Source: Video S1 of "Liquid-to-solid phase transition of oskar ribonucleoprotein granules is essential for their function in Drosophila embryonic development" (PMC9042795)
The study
The authors examine the physical properties of the granules that carry oskar mRNA to the posterior pole of the fly oocyte, and how these properties relate to the RNA's localization and translation.

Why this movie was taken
To follow individual granules over time in living, dissected egg chambers. oskar mRNA carries MS2 loops bound by MCP-EGFP, so the grayscale signal reports tagged oskar RNA. Three panels, labelled in the frames, left to right: Fig. 1B (1), stage 10 egg chamber, cortical region about 15-20 µm from the posterior pole; Fig. 1B (2), stage 10, at the posterior pole; Fig. S1A, stage 12, cortical region at the posterior pole. Yellow arrowheads point out granules of interest; in Fig. S1A, a cluster. Each panel has its own min:sec clock: the left runs 00:00 to 04:12 (about 1 s per frame), the other two 00:00 to 02:06 (about 0.5 s per frame), so the panels do not play at the same speed. Scale bars 2 µm.

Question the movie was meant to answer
How do individual granules move, and what happens to granules that lie close together or touch, over a few minutes?

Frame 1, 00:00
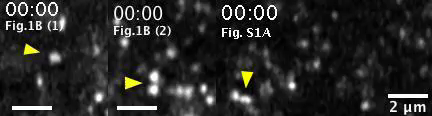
The oocyte stores its maternal oskar mRNA in RNA-protein granules, each holding several transcripts with RNA-binding proteins. From earlier work, nurse cells make the RNA, and up to about stage 10 kinesin-1 brings it to the posterior pole along a weakly biased microtubule network; actin and myosin-V help hold it there (PMC7112953). Later, streaming cytoplasm brings more, and by stages 12-13 the granules at the pole gather into larger founder granules, agglomerates of many small particles (PMC10484445). Translation is repressed in transit and switched on at the pole, where Oskar protein assembles the germ plasm. MCP-EGFP on the MS2 loops reports the tagged RNA, not Oskar protein or translation.

The experiment tests the material state of these granules: liquid droplets that touch should fuse and round up within seconds to minutes, whereas solid-like ones should stay distinct.

At the start, the RNA is already packed into discrete puncta. In the stage 10 cortex away from the pole, the marked granule is a single compact body, slightly angular in outline. At the pole, two marked granules lie side by side, their centres roughly 0.65 µm apart, with a row of others nearby. At stage 12, the marked cluster is a short, bent row of about three granules, with a dimmer body trailing from one end. Their apparent sizes are near the optical limit, so contact cannot be confirmed, and one frame says nothing yet about motion or fusion.

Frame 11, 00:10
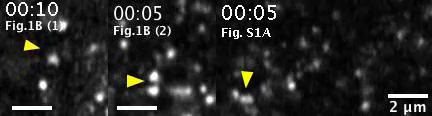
Granules in all three regions mostly jostle in place, with no fusion over 10 s in the left panel or 5 s in the other two. At the pole, the marked pair keeps two separate peaks about 0.65 µm apart. The stage 12 cluster still resolves into two or three peaks whose brightness flickers. That is compatible with solid-like granules, but liquid ones that never quite touch would look the same, and seconds are too short to exclude slow fusion.

Away from the pole, the marked granule shifts only about 0.1 µm, its angular outline wavering without steadily rounding up. Its unmarked neighbour moves about 0.25 µm, mostly in the last 3 s, while the more distant granule barely shifts, so this is not drift of the whole field. The step is too short to distinguish motor-driven movement from cytoplasmic jostling. The neighbour also looks brighter and rounder, probably because it moved into focus rather than gaining RNA.

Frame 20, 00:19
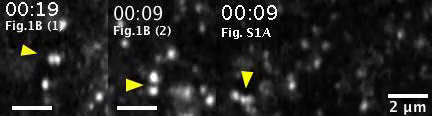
The marked granule away from the pole now shows itself to be at least two bodies lying against each other. It brightens and looks almost round at 00:12, widens by about 00:14, develops a notch, and by 00:19 has two peaks about 0.3 µm apart. The "single compact body" of the first note was therefore probably two granules that overlapped along the viewing axis and have since turned or shifted into the focal plane. A single granule splitting, or a second one arriving from out of focus, would look similar. Two granules that stay distinct this close together would favour a solid-like state, but 0.3 µm is near the optical limit and contact is not proven.

At the pole, the marked pair keeps its separation of about 0.65 µm over 4 s, while the row beside it blurs, probably as its granules leave focus. The stage 12 cluster still resolves into two or three peaks, without rounding up.

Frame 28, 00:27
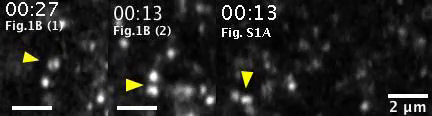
The two marked granules away from the pole appear to travel as one unit, which fits granules that stick together without merging. They hold position until 00:23, then within about a second shift roughly 0.25 µm toward the neighbouring granule, tilt and dim. By 00:27 they have partly brightened and levelled, still showing two peaks about 0.3 µm apart. The neighbour stays bright and nearly still during the jump, so drift or refocusing of the whole field is unlikely; the pair probably tipped partly out of focus. Keeping their spacing through this movement strengthens the reading of two attached bodies over a chance overlap, though a shared cytoplasmic cage could also carry them together. One short step cannot tell a motor's pull from local flow.

At the pole, the marked pair remains about 0.65 µm apart. The stage 12 cluster stays elongated; its closest peaks now blend, within its earlier flicker, so this is not evidence of fusion.

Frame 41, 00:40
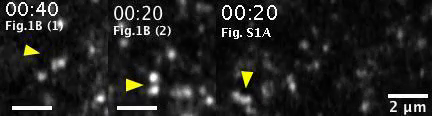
The granules keep their identities while jostling: in the cortex away from the pole, the marked pair stretches apart slightly instead of coalescing. Its two peaks separate from about 0.3 to 0.4 µm by 00:34 and stay near that spacing, while the pair shifts roughly 0.2 µm, away from where the neighbour lies. A liquid droplet relaxing after fusion should round up instead. The wider gap suggests that the contact is flexible or that the pair is turning further into the focal plane; it also leaves real detachment possible. The peaks brighten unevenly at 00:34-00:36, then even out, probably through focus.

The neighbour moves on its own schedule, jumping about 0.2 µm and dimming in the last 2 s while the pair hardly shifts, so they are not carried along together.

At the pole, the marked pair still holds about 0.65 µm, and the row beside it partly resolves again, supporting the earlier focus explanation. The stage 12 cluster remains elongated, its peaks blending only within the usual flicker.

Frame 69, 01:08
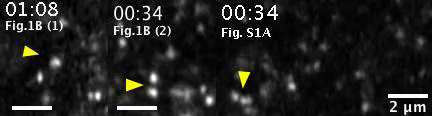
The marked granules away from the pole now overlap in view, which could be fusion but is more simply explained by the pair turning end-on. Their peaks draw in from about 0.35 to 0.25 µm by 00:49, blend by 00:54, dim at 01:03 and return as one roundish body at 01:08. The dimming shows that the pair is moving in depth, and at the start it also looked single before resolving into two. A fused droplet should stay single, so reappearance of two peaks would argue against fusion.

The more distant bright granule does the reverse: from 00:54 it shows a dimmer companion, settling about 0.35 µm away. The companion probably moved or turned into focus, although splitting is not excluded.

At the pole, the marked pair stays about 0.7 µm apart. The stage 12 cluster shifts slightly as a group and its outer granule separates more clearly again, supporting the view that its earlier blending was not fusion.

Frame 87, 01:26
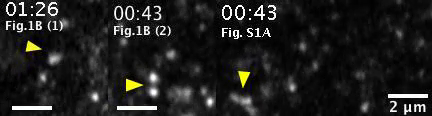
The marked body away from the pole does not settle into a sphere, which weakens the case that the two granules fused when their peaks merged. It stays roundish to 01:14, turns broad and almost square while dimming by 01:20-01:23, and is elongated and tilted by 01:26. A freshly merged liquid droplet should stay round once relaxed, so two attached granules tumbling through the focal plane fit better. Two clear peaks have not returned, however, so fusion into a stiff, irregular body remains possible.

The neighbour dims after 01:20 and briefly looks uneven, probably by moving in depth, yet it stays about 1 µm from the marked body. The distant granule's companion fades until only one peak remains by 01:23; the survivor does not clearly brighten or enlarge, so loss of focus is likelier than fusion.

At the pole, the marked pair remains distinct, just under 0.7 µm apart. The stage 12 cluster dims and its peaks blend again in single frames, but averaging a few seconds shows the row unchanged: gaps of about 0.45 and 0.3 µm, then about 0.5 µm to the dimmer body trailing at an angle. Its parts behave as a fixed array rather than relaxing together.

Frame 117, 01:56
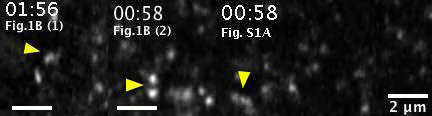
The two granules away from the pole had probably not fused: the marked body separates again into two peaks, as the earlier note said would argue against fusion. By 01:36 a dimmer partner lies about 0.4 µm from the brighter one. The pair then dims, returns as a tilted, elongated body at 01:46, brightens at 01:51 with the partner as a close shoulder, and by 01:56 is dim and spread out again. This repeated approach and separation fits stiff granules tumbling in a loose association better than a droplet relaxing toward a sphere, though a different granule coming into focus could mimic the partner.

In the last 5 s the pair shifts roughly 0.4 µm. The neighbour moves less, about 0.15 µm, but partly in the same direction, while the distant granule does not follow. The two may therefore share a small local displacement, with the pair's turning adding to its apparent shift. The neighbour stays rod-like from 01:31, too long for a brief motion blur; it may be two unresolved granules.

At the pole, the marked pair stays about 0.7 µm apart. The stage 12 cluster resolves into peaks, then dims with its surroundings, still elongated.

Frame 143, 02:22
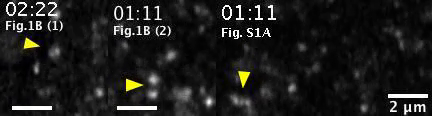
The marked granules away from the pole keep behaving as two bodies that turn against each other rather than one relaxing droplet. They appear as two nearly equal peaks about 0.3 µm apart at 02:00, blend into a broad patch by 02:05, become elongated and tilted by 02:13, look rounder at 02:18, and are tilted again at 02:22. The rounder phase is brief, so it is no sign of fusion.

The pair and its neighbour swing back together, mostly between 02:01 and 02:07: both move about 0.25 µm back along the axis of their last shift, while the distant granule, which fades and returns, moves the other way. This shared step, at about 0.04 µm/s, probably reflects local cytoplasmic movement added to individual jostling. At stage 9, most oskar particles drift with the surrounding cytoplasm at up to about 0.1 µm/s, whereas motor-driven runs average nearly 0.5 µm/s (PMC2585615), so a motor on these granules is not needed to explain it. The rod-like neighbour turns more upright and looks shorter from 02:09, as a stiff, elongated body or an unresolved pair would when rotating.

At the pole, the pair remains a little over 0.7 µm apart, and the stage 12 cluster remains elongated with partly resolved peaks.

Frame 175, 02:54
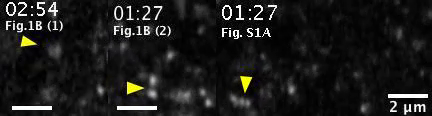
The two granules away from the pole again reveal themselves as separate bodies, so their merged phases are best read as changing orientation rather than progressive fusion. After a blurred, upright phase at 02:27, they lie side by side at 02:33 with peaks about 0.4 µm apart. They then dim, look rounder at 02:43-02:49 and become a faint, broad patch by 02:54, probably moving partly out of focus.

The rod-like neighbour fades but does not vanish: from 02:36 to 02:54 its brightness falls by more than half, yet a faint rod stays traceable beside the pair. It fades much more than the pair does, so bleaching alone does not explain it; it most likely moved partly out of the focal plane, independently of the pair, without necessarily losing RNA.

At the pole, the marked pair still keeps about 0.7 µm between centres, although the upper granule dims late. Nearby, a smaller granule flickers in at 01:18-01:21; a similar one lies about 0.6 µm away at 01:24 and is gone by 01:27. If these are the same granule, it is far more mobile than the pair, but its identity is uncertain. The stage 12 cluster flickers, then ends still elongated, with about three peaks.

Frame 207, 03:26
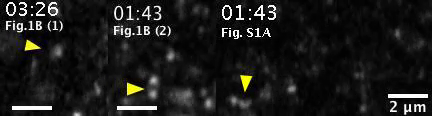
The two granules away from the pole stay associated without relaxing into one sphere, extending the tumbling seen earlier. Coming back from the faint patch, they brighten by 03:05 as a tilted, elongated body. At 03:10-03:15 one dominates, with its partner a dimmer shoulder about 0.3 µm to the side. They look compact at 03:21 and slightly elongated again at 03:26. The uneven brightness probably reflects their different depths, though unequal RNA content is possible.

The faded neighbour stays traceable about 1.3-1.5 µm from the pair, and at about 02:57-03:10 it resolves into two weak, nearly equal lobes roughly 0.45 µm apart before looking like one rod again. It is therefore probably a second pair of granules lying close together without merging, although at this low signal an irregular single body is not excluded.

At the pole, the marked granules keep a spacing of about 0.7 µm and the upper one brightens again, so its dimming was temporary. The stage 12 cluster stays elongated, one end granule distinct and the others partly blended; about 100 s have passed there without rounding up.

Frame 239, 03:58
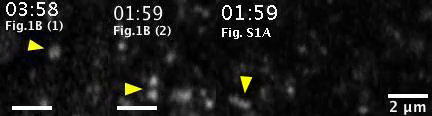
The two granules away from the pole again resist rounding up: the marked body is clearly elongated and tilted from 03:31 to 03:47, with the partner showing as a dimmer extension at 03:31. A low-viscosity droplet would be expected to relax over those 16 s, so two attached stiff granules remain the simpler reading, although a very viscous merged body could also hold this shape. The body is more compact at 03:53, then a dim, broad patch by 03:58, as in its earlier passes through focus.

The neighbouring rod sharpens at 03:42-03:53, then fades, about 1.6 µm from the pair. Its return to brightness shows that it had dimmed by moving in depth rather than by losing its RNA, and it stays nearby without joining the pair.

At the pole, the marked granules remain 0.65-0.7 µm apart and keep their positions relative to the surrounding row, so almost two minutes side by side have brought neither merging nor escape, as anchoring would predict. The stage 12 cluster remains a tilted row with two or three peaks.

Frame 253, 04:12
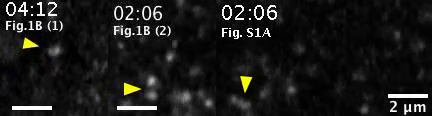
The two granules away from the pole end the recording as they began to show themselves at 00:19, as separate bodies side by side. From the broad patch they look compact at 04:00-04:03, then the partner emerges beside the brighter one from 04:05, about 0.35 µm away at 04:07. The pair dims at 04:10 and returns elongated, with a close shoulder, at 04:12. Four minutes of close approach without lasting rounding favours stiff, loosely attached granules over low-viscosity droplets, though contact was never resolved and very slow fusion is not excluded.

At the pole, the marked peaks blur together around 02:03 but separate again to about 0.7 µm by 02:06, so that was flicker or focus. The stage 12 cluster dims yet stays elongated.

A stiff state could let granules crowd at the cortex while keeping their separate RNA contents; this signal cannot show whether that affects translation.

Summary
The oocyte carries oskar mRNA to its posterior pole in granules that are held there for local translation. Earlier work implicates kinesin-1 transport and actin-dependent anchoring (PMC7112953), then delivery by streaming cytoplasm in late stages (PMC10484445). MCP-EGFP reports the tagged RNA, not translation.

In the stage 10 cortex away from the pole, the marked body looked single at 00:00 but showed two peaks about 0.3 µm apart by 00:19-00:27. It merged in view by 01:08, looked elongated at 01:26, separated by 01:36 and 02:33, blurred at 02:54 and showed two peaks again at 04:07. This fits two loosely attached granules tumbling through focus. Its rod-like neighbour faded from 02:36 but stayed traceable, showed two lobes about 0.45 µm apart near 03:00 and sharpened again at 03:42-03:53, so it is probably a second unmerged pair that moved in depth.

At the pole, the marked pair stayed 0.6-0.75 µm apart through 02:06, apart from a brief blur. The stage 12 cluster, a bent row of three granules with a dimmer fourth body, kept nearly constant gaps while its peaks flickered. Signal fell by a little under half in all regions, probably largely from bleaching, so dimming need not mean RNA loss.

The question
The movie answers partly. Granules away from the pole jostle locally, with sub-micrometre jumps (about 0.2 µm within a second at 00:23-00:24), and shift relative to each other by about 0.3 µm over 40 s. No sustained directed run is evident among the followed granules, unlike the 2-3 µm runs at nearly 0.5 µm/s that a minority of particles make at stage 9 (PMC2585615). Close granules did not visibly coalesce into a lasting round body: the left pair reappeared as two peaks at 00:27, 01:36, 02:33 and 04:07, the pole pair was distinct at 00:00, 00:43 and 02:06, and the stage 12 row kept gaps of about 0.4, 0.3 and 0.5 µm from 00:00 to 02:06. Coalescence can be seen in such oocytes when it happens: in the same study's Video S6, where a FUS low-complexity domain is tethered to oskar, a micron-sized posterior body built of separate lobes draws together from more than twice as long as wide to nearly equal axes within about 45 s. The contrast favours solid-like granules here over low-viscosity droplets. However, peaks near the optical limit and movement in depth leave contact unproven, and very slow fusion or liquid droplets with surfaces that resist merging remain possible.

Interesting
1. Granules at the pole keep fixed places: relative positions change by only about 0.06 µm over 40 s, near the measuring error, against about 0.3 µm away from the pole. The whole array shifts slowly together by about 0.2 µm, and the pole pair keeps its orientation while the other pair tumbles. Anchoring may restrict rotation as well as escape. Confidence is moderate for the difference, low for its cause, with one egg chamber per panel at most. Test: track many pairs in 3D, with and without actin disruption or after loss of Oskar protein.

2. The stage 12 cluster moves as one rigid, bent array. It may be an early founder granule, since by stages 12-13 these are agglomerates of many oskar particles (PMC10484445); granules held separately along a cortical filament or membrane would look the same. Confidence is low to moderate. Test: super-resolution imaging with actin and endosome markers, comparing row frequency with randomized positions.

3. The tumbling pair and its neighbour swing together, out at about 01:51-01:58 and back about 0.25 µm at 02:01-02:07, after earlier independent jumps, while a distant granule moves the other way. Local cytoplasmic movement may add to individual jostling. Confidence is moderate for the shared movement, low for its cause. Test: co-track inert beads or yolk, then inhibit kinesin-1 or depolymerize microtubules.

